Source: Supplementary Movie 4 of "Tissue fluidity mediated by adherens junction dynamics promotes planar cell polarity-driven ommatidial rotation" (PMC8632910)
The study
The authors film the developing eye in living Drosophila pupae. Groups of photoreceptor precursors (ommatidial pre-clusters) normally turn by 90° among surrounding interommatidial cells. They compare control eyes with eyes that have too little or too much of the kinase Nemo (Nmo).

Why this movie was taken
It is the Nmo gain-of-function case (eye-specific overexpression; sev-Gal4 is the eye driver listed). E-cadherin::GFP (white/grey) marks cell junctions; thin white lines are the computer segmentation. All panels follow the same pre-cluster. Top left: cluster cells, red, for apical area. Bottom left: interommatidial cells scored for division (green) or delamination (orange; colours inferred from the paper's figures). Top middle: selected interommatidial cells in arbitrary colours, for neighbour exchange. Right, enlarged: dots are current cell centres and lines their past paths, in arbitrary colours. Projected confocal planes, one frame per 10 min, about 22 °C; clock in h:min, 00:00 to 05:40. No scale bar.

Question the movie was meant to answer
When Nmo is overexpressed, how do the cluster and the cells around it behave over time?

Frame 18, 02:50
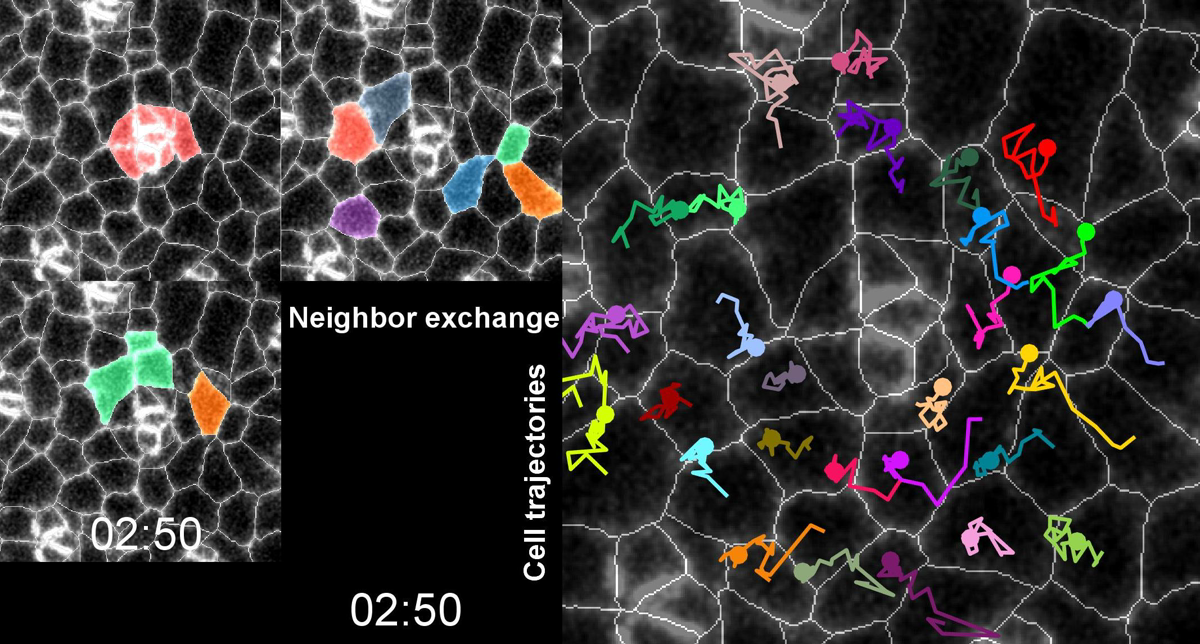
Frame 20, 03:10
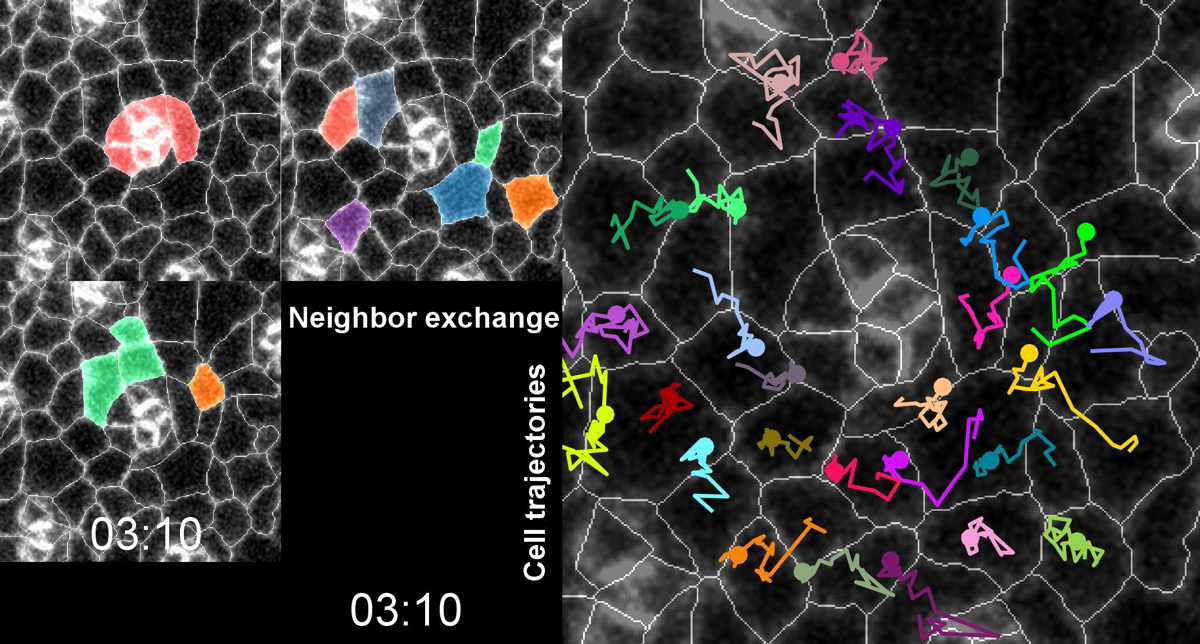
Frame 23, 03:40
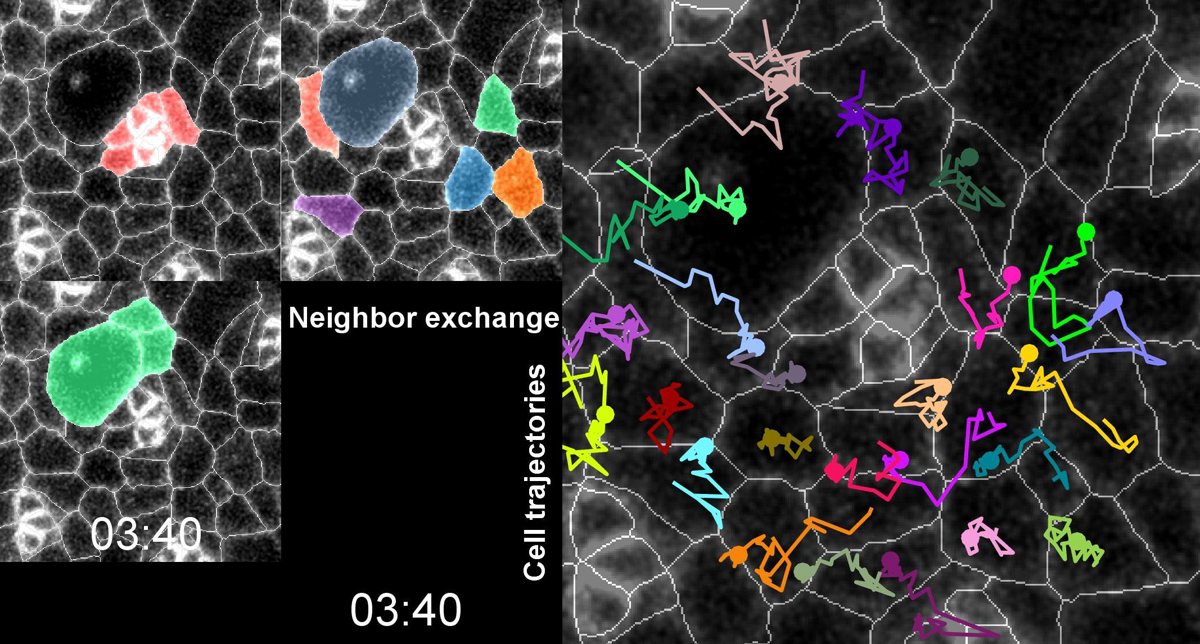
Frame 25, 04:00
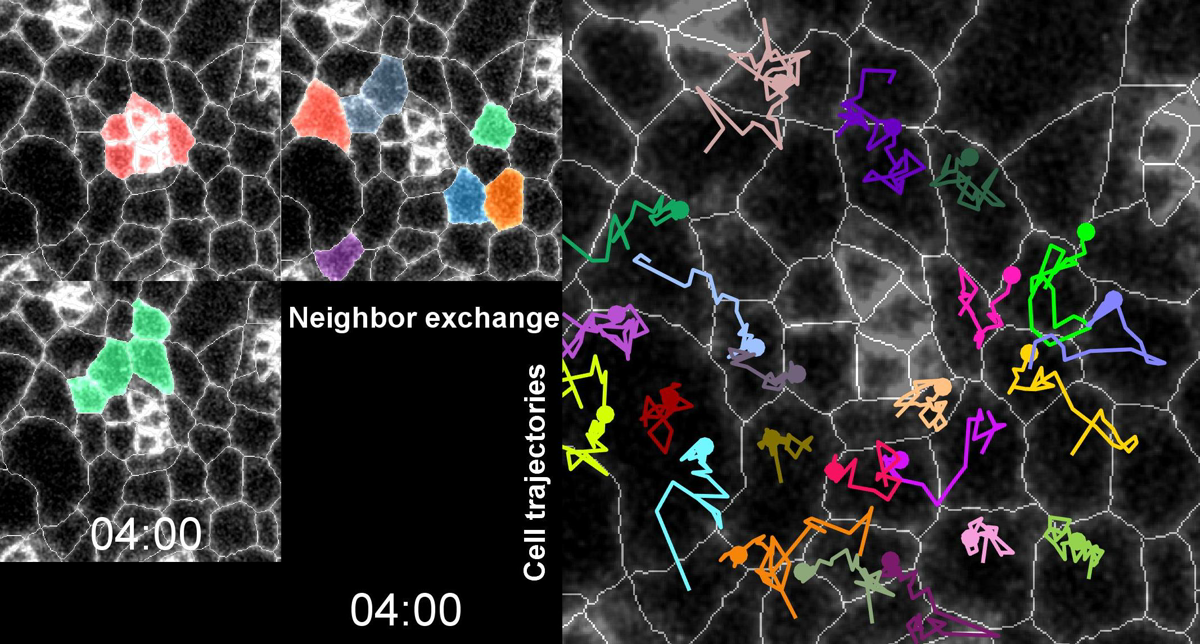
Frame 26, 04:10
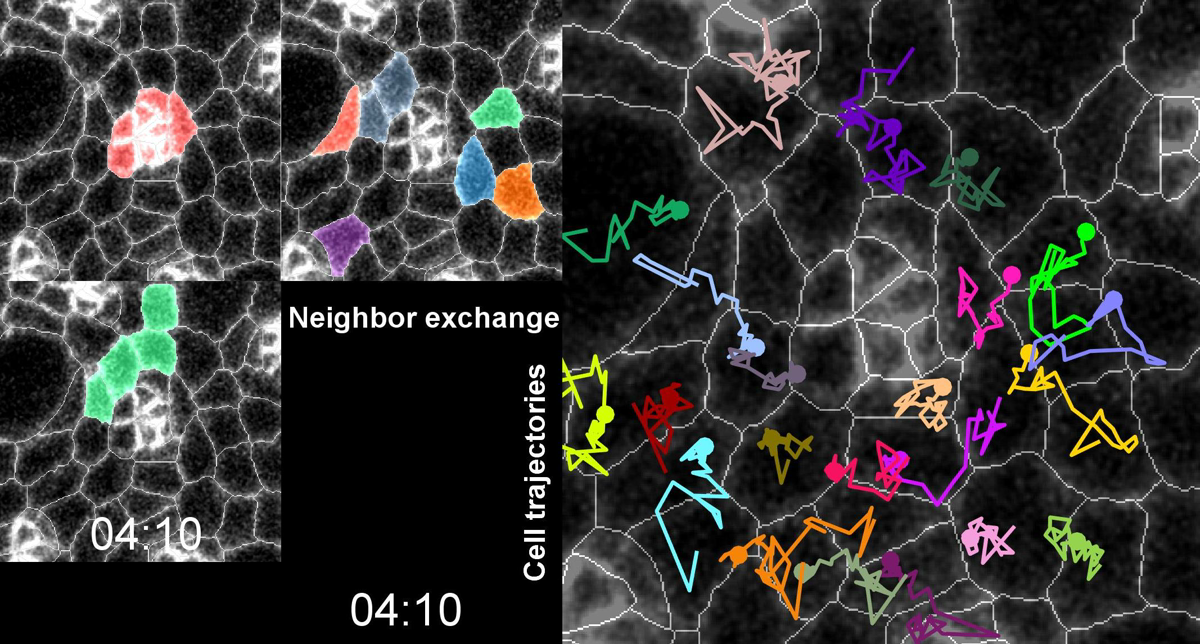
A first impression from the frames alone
One mitotic neighbour tilts and stretches the pre-cluster, which recoils within 10-20 min. Seen: the neighbour is angular at 03:30, has a huge smooth apex at 03:40 and is two daughters by 03:50. The pre-cluster goes from compact to oblique and back to compact by 04:00, and the flattened neighbour re-expands. Inference: the pre-cluster behaves elastically on this time scale, so a single-time-point orientation reading can include a passive, mitosis-driven tilt. This could add angular scatter to fixed-tissue rotation measurements.

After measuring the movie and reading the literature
Dividing neighbour briefly squashes one eye cluster
When one cell beside a developing fly-eye cluster ballooned to divide, the near side of the cluster was flattened for about 20 minutes without the cluster's measured axis turning, but similar divisions in three movies gave mixed results.

In the developing fly eye, photoreceptor clusters turn among interommatidial cells that are still dividing. A dividing epithelial cell swells and rounds, so a cluster beside it may be squeezed. The first reader proposed that one division at 03:40 tilted and stretched a cluster, which sprang back, and that such tilts add scatter to rotation measurements. No test here can establish cause: that needs division to be blocked or the swollen cell removed. What speaks against the claim comes first: the cluster's axis did not tilt in this event, and its outline did not stay recovered.

The squeeze itself is real. The neighbour is angular at 03:30, a large smooth disc at 03:40 and two daughters at 03:50. In the same frame the cluster's hull aspect ratio rises from 1.22 to 1.66, then falls to 1.57 and 1.19. An independent segmentation agrees, and shows the contacted precursor flattening and re-expanding. Mitotic pushing is the likeliest cause, by inference.

The axis between the presumed R2 and R5 centres, which is what the paper measures, read 14.1 degrees before and during swelling, and fell 7 degrees at division, near the usual scatter of 5.8 degrees. From 04:10 the outline is elongated again for most of an hour without a mitosis at that flank, so elastic recoil cannot be told from the cluster's own pulses.

Does it repeat? I found eight mitoses touching three clusters, judged by eye. A clear change in aspect ratio occurred in three: this one, and two of two in the control. In the control, one recovered within ten minutes and one only partly. None of four in Nemo loss-of-function did, though three shifted the outline angle. The R2-R5 angle changed by a median 7.4 degrees at the eight onsets against 3.5 in 39 other steps, in mixed directions (p = 0.08). This neither shows nor excludes that mitoses add scatter to rotation readings. The whole-field movie is also inconclusive: larger changes near mitoses mostly vanished after matching, and the test could only detect tilts of about 15 degrees.

The paper plots average divisions and single-cluster pulses (Figs 1-3, Supp Figs 5, 6) and shows swollen cells beside clusters, apparently including this event in Fig. 3g, but the passages read do not connect the two. That mitotic cells push on neighbours is already stated for the fly notum (PMC5769646). What remains new is a modest example. Aligning R2-R5 angle to many adjacent mitoses, at one-minute frames, would settle the scatter question.

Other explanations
1. Autonomous pulses: the paper reports constriction/expansion and rotation/anti-rotation in single clusters, with stronger relaxation in nmo GOF. For: large outline changes without an adjacent mitosis (f25-26); 12 of 39 non-mitotic steps have R2-R5 changes of 7 deg or more. Against: at f23 the flattening faces the mitotic cell and appears with it. 17% as main cause at f23; about 60% as contributor to f24-26.
2. Segmentation artefact. Against: the raw membrane moves and both panels agree. 3%.
3. Projection or focus effect of the bulging apex: untestable in projected planes. 5%.
4. True axis tilt at f23. Against: 14.1 deg in both frames; but other mitotic onsets do show 5-12 deg changes, of mixed sign.

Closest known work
PMC5769646 (opened, passages) is nearest: mitotic cells in the Drosophila pupal notum round up by pushing on their neighbours. Same mechanical idea; differs in tissue and in studying the mitotic cell. What is left as new is only the example of an eye cluster squeezed while its R2-R5 axis was unchanged.
PMC8632910 (source, opened): same clusters, pulses and anti-rotation; does not align single mitoses with cluster shape or angle.
PMC7132200 (abstract only): E-cadherin falls in rounding Drosophila cells; no neighbour measurement.
PMC6731590 (abstract only): integrins and synchronous rotation; another cause of angle scatter.

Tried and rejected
My earlier reading that the core is generally buffered from mitoses: dropped, since 7 of 8 onsets show R2-R5 changes of 5 deg or more. Ellipse fit to the raw red mask: core pixels drop out, replaced by hulls and re-segmentation. Line-threshold segmentation leaked. Movie 1 core-axis test: 37 mitotic transitions, medians 13.4 (onset) and 9.3 deg (end) against 6.4 in 306, p = 0.005, but mitoses sit beside younger clusters; matched 9.5 against 8.8 (p = 0.04), stratified permutation excess 1 deg (p = 0.19). No significant turn relative to the contact (+3.4 +/- 3.0, +5.2 +/- 4.4 deg). The planted-tilt control was found only at 15 deg, so this null is weak. Movie 2 hulls after about f26 are unreliable (overlay drops out).

